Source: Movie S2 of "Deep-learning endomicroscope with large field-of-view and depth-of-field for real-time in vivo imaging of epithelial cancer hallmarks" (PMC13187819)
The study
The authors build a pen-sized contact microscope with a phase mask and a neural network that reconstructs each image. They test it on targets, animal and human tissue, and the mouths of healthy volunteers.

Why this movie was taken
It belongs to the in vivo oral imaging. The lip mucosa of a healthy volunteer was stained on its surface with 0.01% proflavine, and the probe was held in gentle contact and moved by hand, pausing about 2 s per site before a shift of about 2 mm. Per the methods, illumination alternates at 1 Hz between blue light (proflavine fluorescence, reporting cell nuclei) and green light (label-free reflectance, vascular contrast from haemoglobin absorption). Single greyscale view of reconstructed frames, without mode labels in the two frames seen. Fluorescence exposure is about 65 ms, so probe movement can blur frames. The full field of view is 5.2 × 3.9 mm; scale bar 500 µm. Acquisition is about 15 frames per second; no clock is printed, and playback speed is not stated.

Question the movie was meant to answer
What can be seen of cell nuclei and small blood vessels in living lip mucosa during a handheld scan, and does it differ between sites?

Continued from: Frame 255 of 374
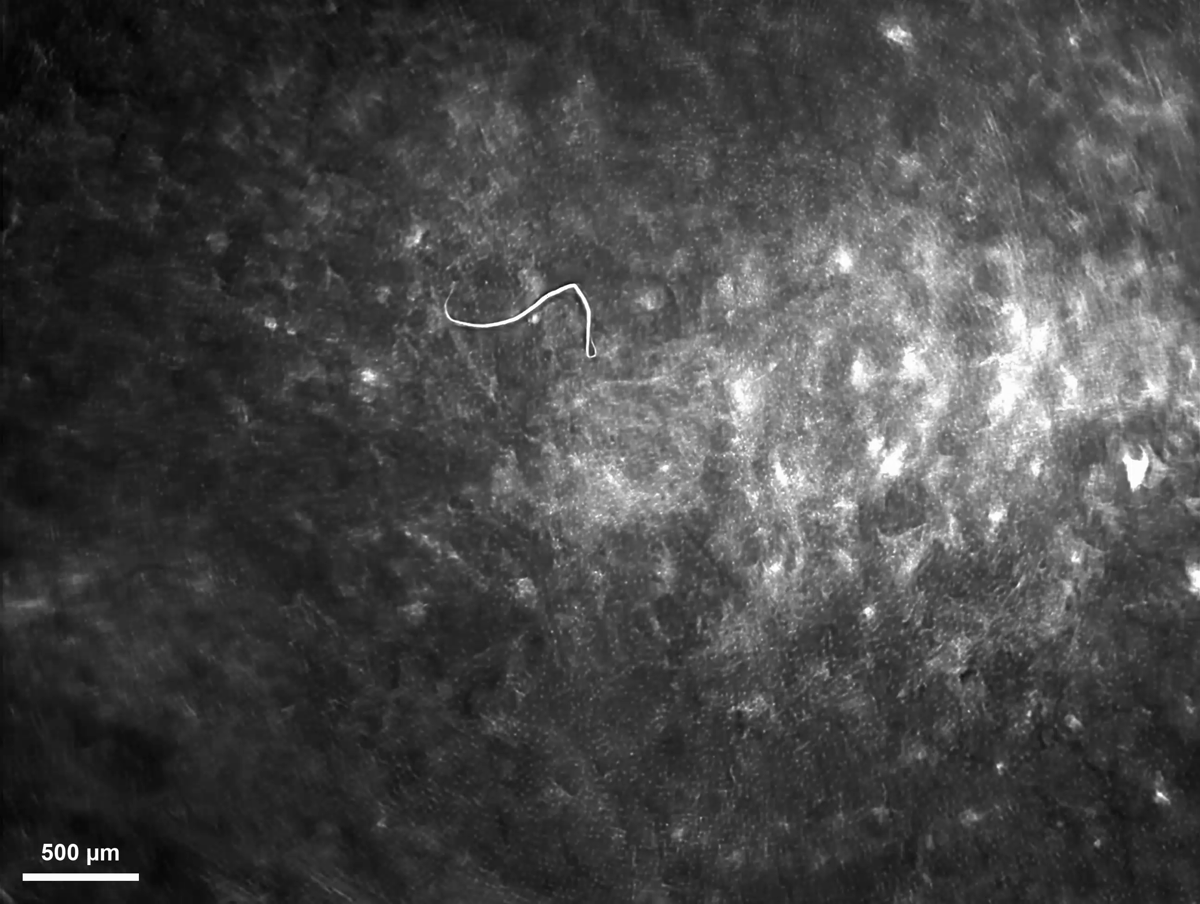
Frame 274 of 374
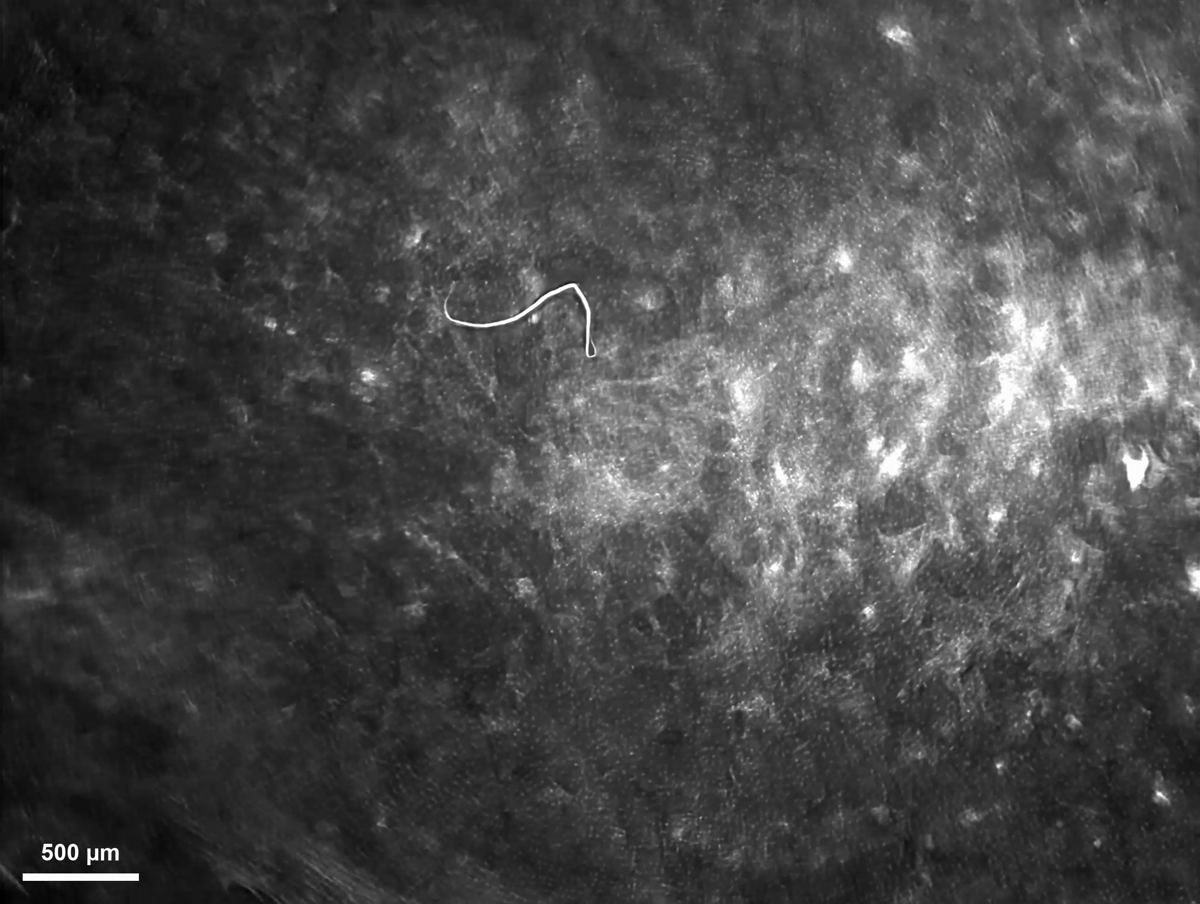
The superficial epithelium has come to rest under the probe, but the capillary bed below keeps slipping. Nuclei and surface debris stay within about 2 µm over most of the field and keep their even scatter. The vessels meanwhile slide by 10–20 µm, and by up to about 60 µm toward one lower margin, where the surface also drags and turns hazy. The lamina propria is probably shearing beneath an epithelium gripped by the probe. The broad, probably venular vessel keeps its faint continuation beyond the junction, and the branching stays dark, so its earlier fading more likely reflected changing focus or pressure than constriction, though flow itself is not resolved.

In the pale zone, isolated thin hairpins and a short, comma-like loop contrast with the crowded, darker loops nearby even at rest, so the regional difference is not simply motion blur. Papilla shape or depth probably contributes.

The brightest surface patches lie across the broad vessel without a dark band. A dark patch about 240 µm wide with bright, ragged edges is only flanked by a thin loop, so it is probably a lifting or shed flake. As fluorescence returns, the dragged lower margin is hazy and streaked, suggesting local loss of focus or contact.

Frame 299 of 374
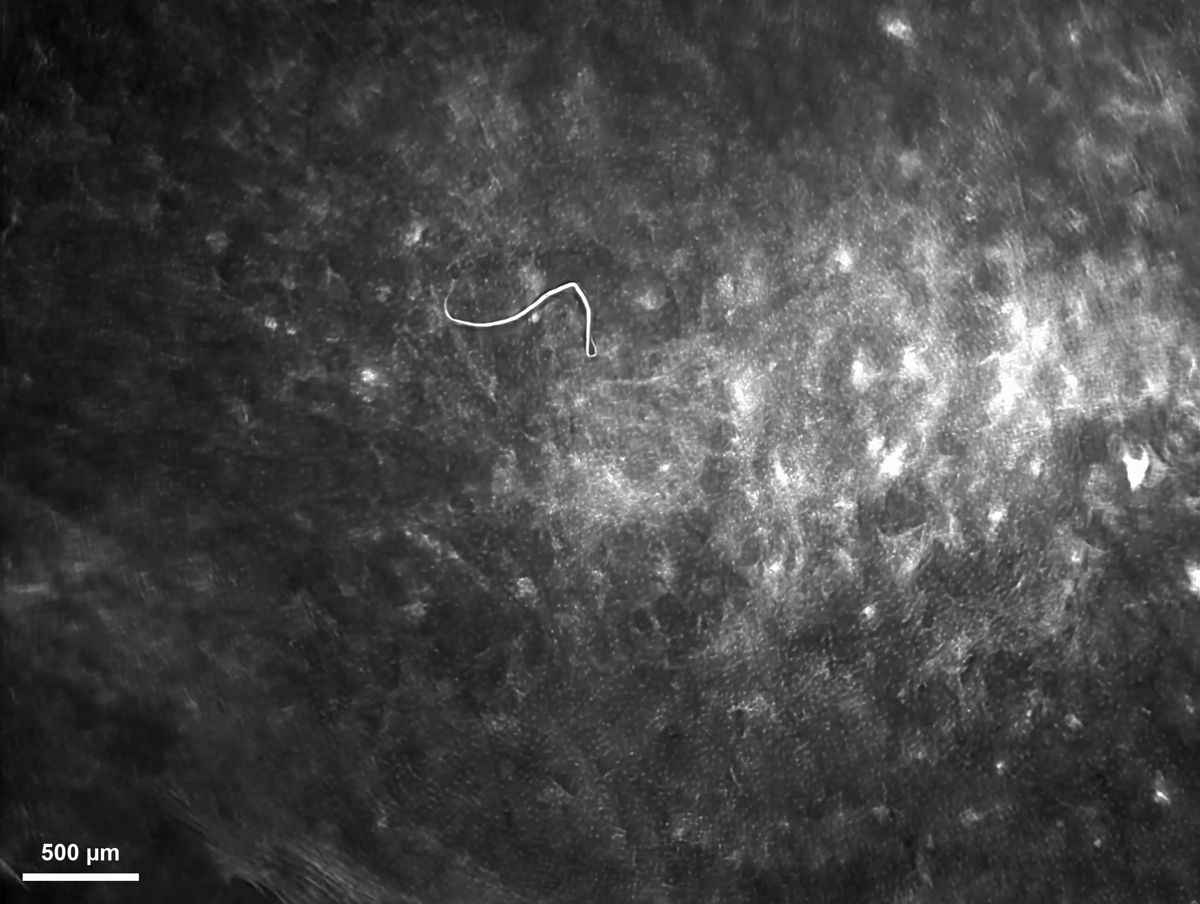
The superficial epithelium stays at rest under the probe, while the vessels beneath keep easing past it. Surface debris and nuclei over most of the field hold position to within a few micrometres, and the same evenly scattered nuclei return after the vascular view. The capillary bed is found 4–35 µm further along than in the previous vascular view, with the largest shift toward one lower margin, and then slips about 5–20 µm in another direction, so the loose lamina propria is still deforming below a held surface.

Hairpins, feeders and the broad vessel's faint continuation keep their branching and darkness, giving no sign of blanching or constriction under this contact. One thin vessel near the short comma-like loop looks beaded. Its dark beads seem to stay in place between vascular views, so they probably mark twists dipping in and out of focus rather than red cells separated by moving plasma gaps, though flow is not resolved.

Just after the earlier switch, a faint dark streak matched a dark vessel junction near the lower margin. Its sharpest trace fades, as overlapping illumination would explain, but fluorescence over that whole vessel group stays about a tenth dimmer throughout the settled phase, supporting a lasting haemoglobin shadow underneath.

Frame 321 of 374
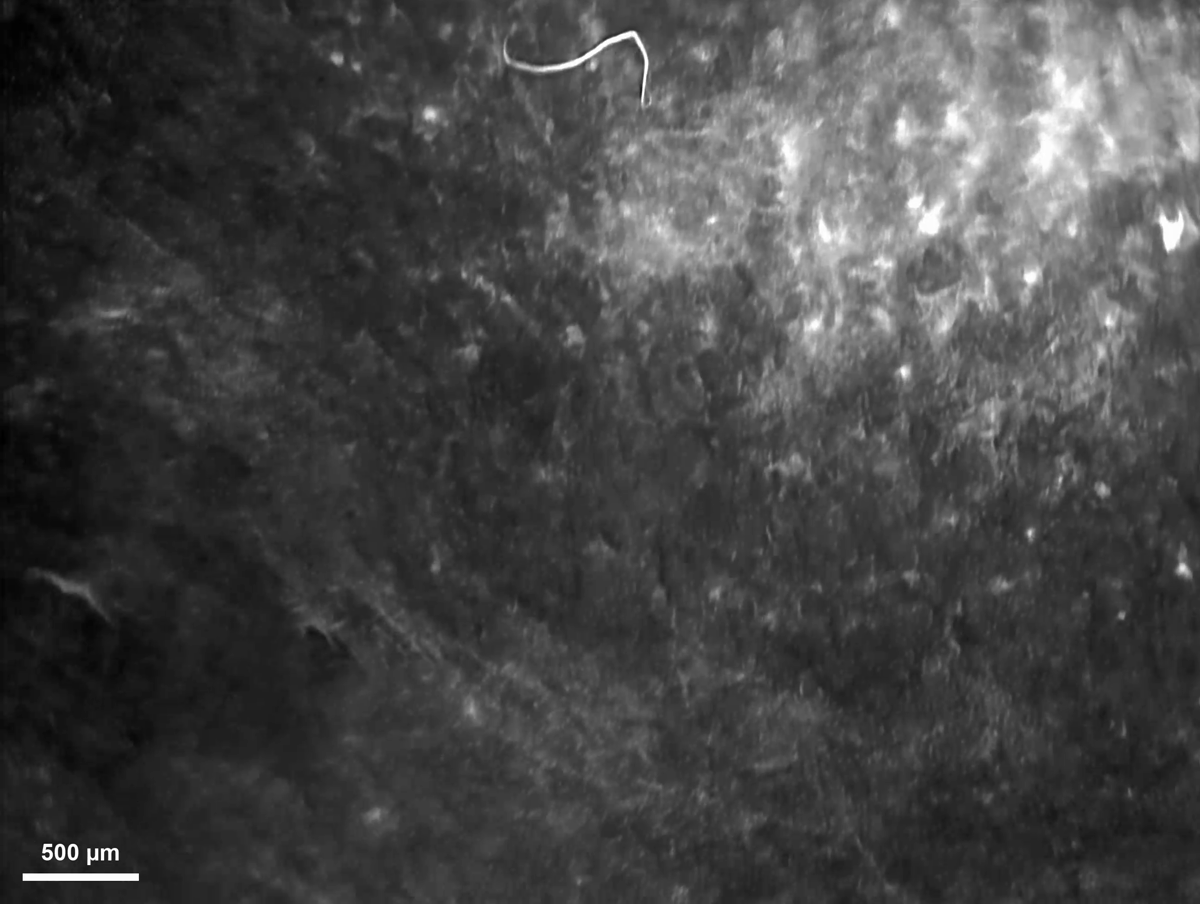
The mucosa is sliding again, with epithelium and capillary bed moving together, bringing a denser vascular area into view. Strand, dark flake and bright irregular body travel about 1.0–1.1 mm, at roughly 50 µm per frame before slowing to about 35. Tissue toward the dim side shifts slightly farther, so the soft sheet is probably also turning or stretching. Separate nuclei blur into haze; as motion slows, surface texture recovers but an orderly nuclear scatter does not, so defocus probably persists and their spacing cannot be judged.

The entering lamina propria has crowded hairpins, a star-like vessel junction and a broad curved vessel, probably a deeper venule. Hairpins sharpen during the slide and keep their branching, without clear blanching.

At the switch, vessels appear only in one part of the field while fluorescence still dominates elsewhere. This strongly supports mixed illumination, rather than haemoglobin shadows, for such brief lines.

Newly arrived ragged bright ridges beside dark slits are probably surface creases or lifting epithelium.

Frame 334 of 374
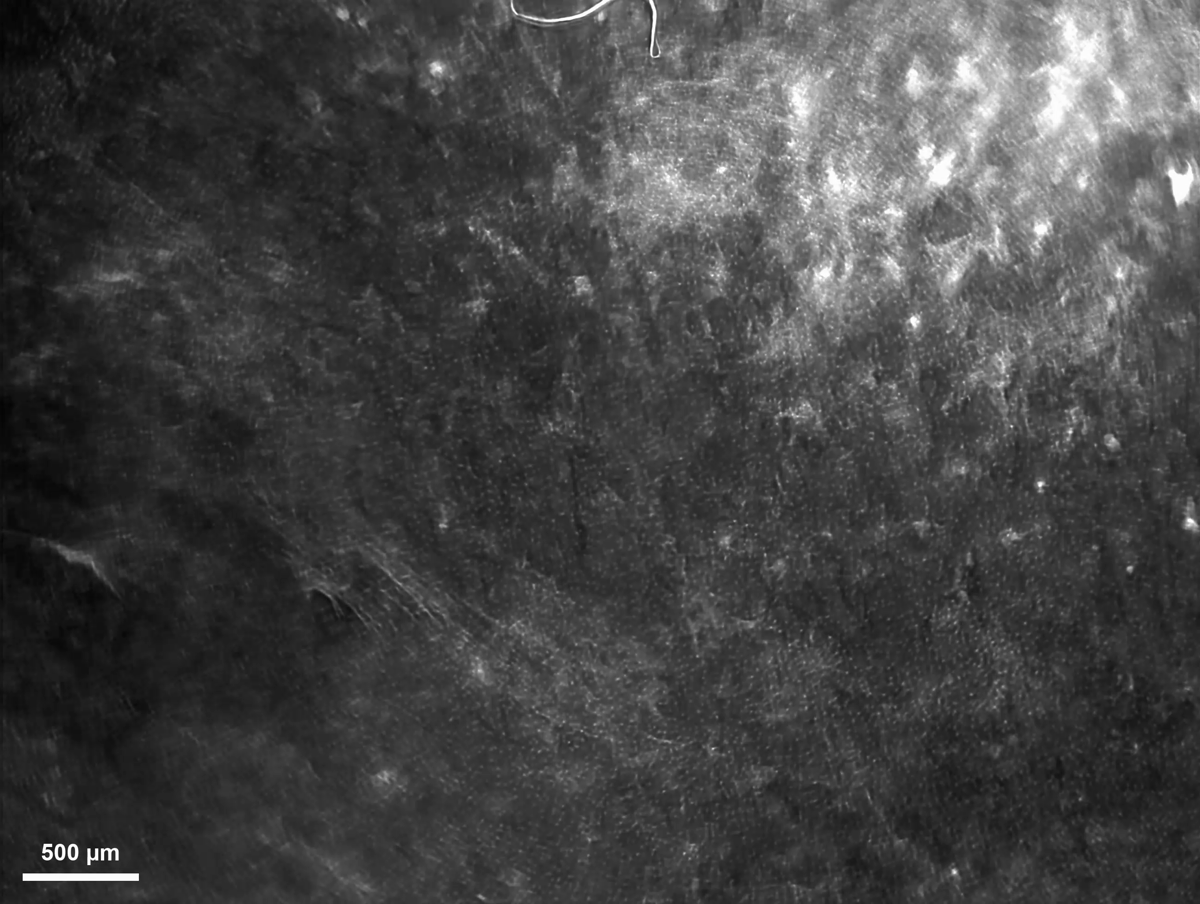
The mucosa is coming to rest at the denser vascular site, and both its layers become readable. Epithelium and capillary bed slide roughly 150–210 µm together, mostly early; the side carrying the flake moves farther, so the sheet still turns or stretches a little. Hairpins keep sharpening after most of that motion has ended, until individual coils resolve at one dark capillary tip, so steadier contact or focus contributes as well as slowing. The broad vessels stay soft, as expected if they lie deeper, and the branching shows no clear blanching.

When fluorescence returns, separate nuclei are again evenly scattered across the centre and opposite lower side, without rows following the crowded loops below. The smooth, dim margin remains unreadable.

The ragged ridges resolve into fine, parallel bright lines oblique to the slide, favouring shallow surface creases over motion streaks. A faint dark line follows the coiled capillary, but so close to the switch, mixed illumination could explain it.

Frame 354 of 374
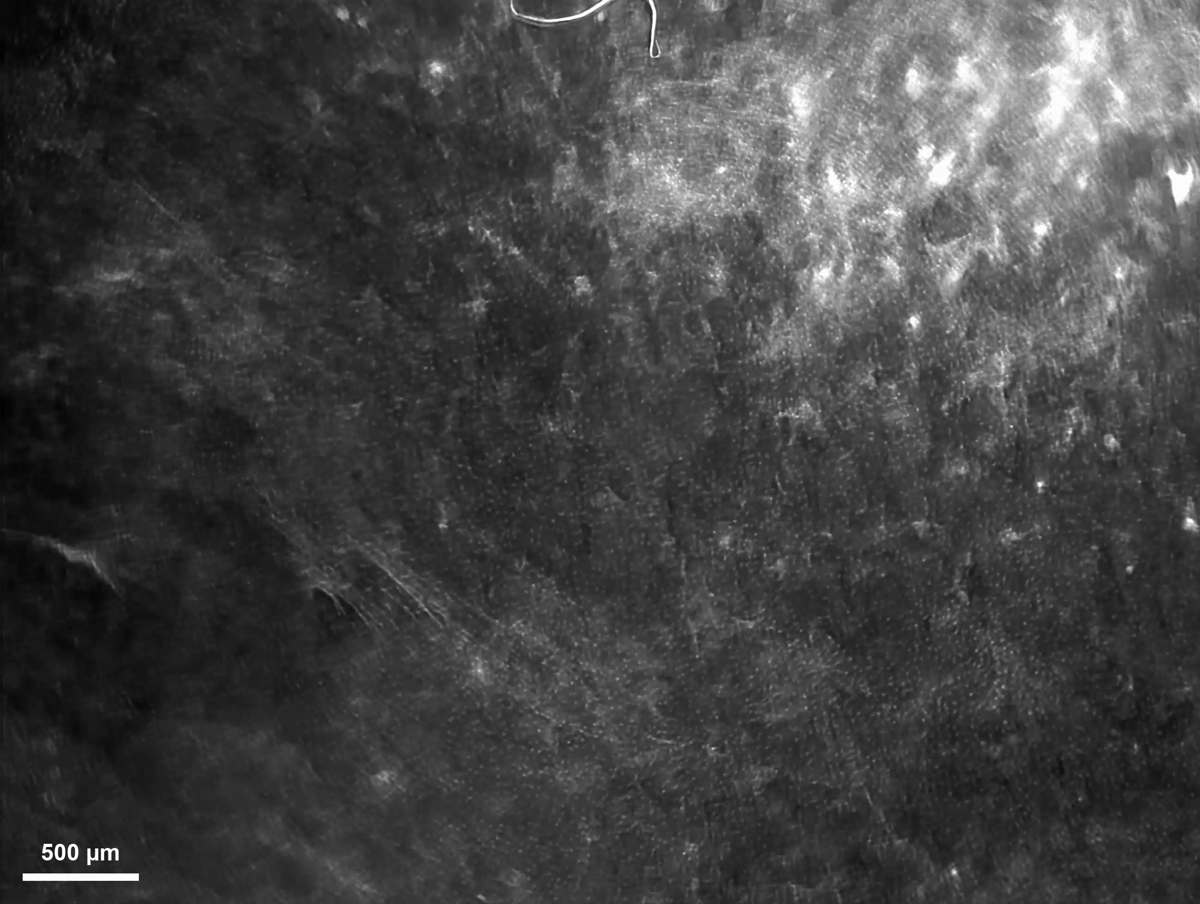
The mucosa rests steadily under the probe, and neither layer visibly responds. Surface landmarks return to almost the same places after the vascular view, and separate superficial nuclei keep their even scatter without obvious rows over the crowded loops. Below them, the hairpins, coiled capillary tip and broad, softer vessels hold their branching and darkness and shift by only a few micrometres, so here the two layers rest together. There is no sign of blanching or constriction, though flow is not resolved.

The fluorescence over the coiled capillary is slightly dim in both phases and most strongly dim in the frame where the illuminations overlap. The wider vessel pattern also stays faintly printed on the fluorescence in settled frames. With the tissue still, this favours a weak, lasting haemoglobin shadow, briefly exaggerated by mixed light.

The oblique bright lines persist with no matching vessels, supporting surface creases. Two areas look pale in the vascular view, but only one carries the proflavine-bright patches. Surface material therefore cannot explain both; uneven light, tissue scattering or vessel depth probably contributes.

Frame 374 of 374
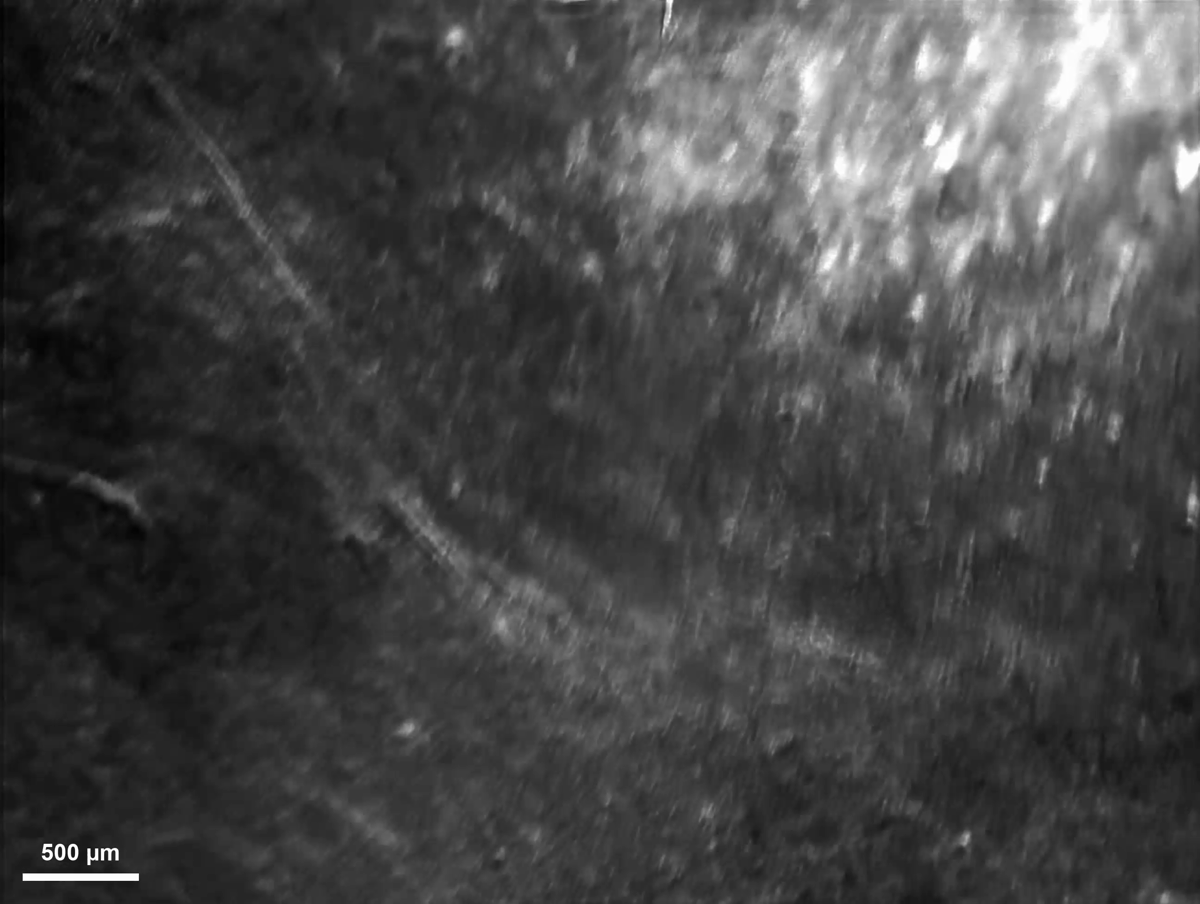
The mucosa lies still through the settled fluorescence phase and the start of the vascular view, with separate nuclei above crowded loops, then begins to slide and deform. By the end, the side carrying the flake has moved about 300 µm, but tissue near the bright irregular body only about 80 µm, so the soft sheet is turning and locally compressing or stretching. A short oblique crease now continues as a curved proflavine-bright line over 2 mm long, probably a fold gathering dye as the surface buckles.

Below it, hairpins toward the pale margin soften and fade first while the coiled capillary is still crisp; as motion speeds up, the coil softens too and a broad vessel darkens. The branching persists, so uneven contact, focus and motion are likelier than blanching, though slight compression remains possible. The final smeared nuclei reflect motion and defocus.

Across the sites readable here, superficial nuclei kept a similar even scatter, while loop density, orientation and vessel calibre varied. Blood flow itself was never resolved.

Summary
Living lip mucosa is a layered system. Flattened superficial epithelial cells keep their nuclei, while capillary loops in the lamina propria below feed that avascular epithelium. Proflavine reports the nuclei, and haemoglobin absorption makes the vessels dark. The two views alternate every 10 frames (374 frames: about 25 s at the stated acquisition rate, or about 37 s if each view lasted 1 s; no clock).

At the first site, nuclei are evenly scattered above hairpins that partly ring a pale disc. The soft sheet starts to slide near frame 43, settles by about 78, slides again from about 97 to 135, then moves about 1 mm to a paler, patchier site (frames 151–181). Its surface rests to about 222, slides until about 254, and rests again to 300. A further slide of over 1 mm brings in denser loops, readable from 334. Finally the tissue shears and a long fold forms (frame 374).

On long slides both layers travel together to within about 0.1 mm. At rest they can separate: nuclei stay within about 3 µm over most of the field while vessels slip 10–40 µm beneath them, more near one margin (frames 194–221 and 265–292). Neither layer clearly responds physiologically to dye, light or contact. Branching persists, blanching is not clear, and blood flow is not resolved.

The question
The movie answers this partly. Separate superficial nuclei are clear when the tissue rests (frames 1, 101, 203, 274 and 354). Sampled areas at different sites give similar counts, roughly 420–530 per mm², with even spacing. Hairpins, coiled tips, feeders and broad, probably venular vessels are clear under green light (frames 24, 150, 184 and 334). The vessels differ more between areas: dark, crowded loops at the first and last sites contrast with thinner, paler ones in the middle. Vessels fill about 20% of the pale zone but about 40% of the crowded corner in the same resting view (frame 267), so motion blur alone does not explain it, although depth, tilt and contact may contribute.

The fluorescence view is not free of vascular information. Light over vessels is roughly 10% dimmer in settled frames at every site tested, probably because haemoglobin absorbs it; mixed illumination exaggerates this at the switches. Nuclear size, cell borders and flow cannot be read reliably here. Motion, defocus and dim margins limit comparison, and one volunteer with a few sites cannot establish true regional differences.

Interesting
1. The capillary bed slips beneath nuclei that do not move, seen both between vascular views and as vessel shadows drifting under fixed nuclei (frames 194–221 and 265–292). The probe probably grips the epithelium while the loose lamina propria shears. Confidence is high for the relative motion, moderate for the cause. Such drag might also tilt the loops, many of which lean one way at frame 184, but natural obliquity could look the same. Test by reversing the scan direction, then lifting and replacing the probe without sliding.

2. Loops ring a pale disc with a dark centre, and a nucleus-free pit interrupts the epithelium there (frames 21–41). This may be a minor salivary duct with its own capillary collar. A second pale disc nearby lacks so clear a ring. Confidence is moderate for the duct, lower for a specialised supply. Test by watching for saliva droplets after stimulation, or with optical coherence tomography.

3. The nuclear scatter shows no obvious rows following the loops, yet about 10–30% fewer nuclear points are detected directly over vessels than elsewhere. Haemoglobin shadows could hide some points, or cells above the papillae could differ. Confidence is moderate for the deficit, low for the cause. Test with registered depth-resolved nuclear imaging, counting nuclei over and between loops.

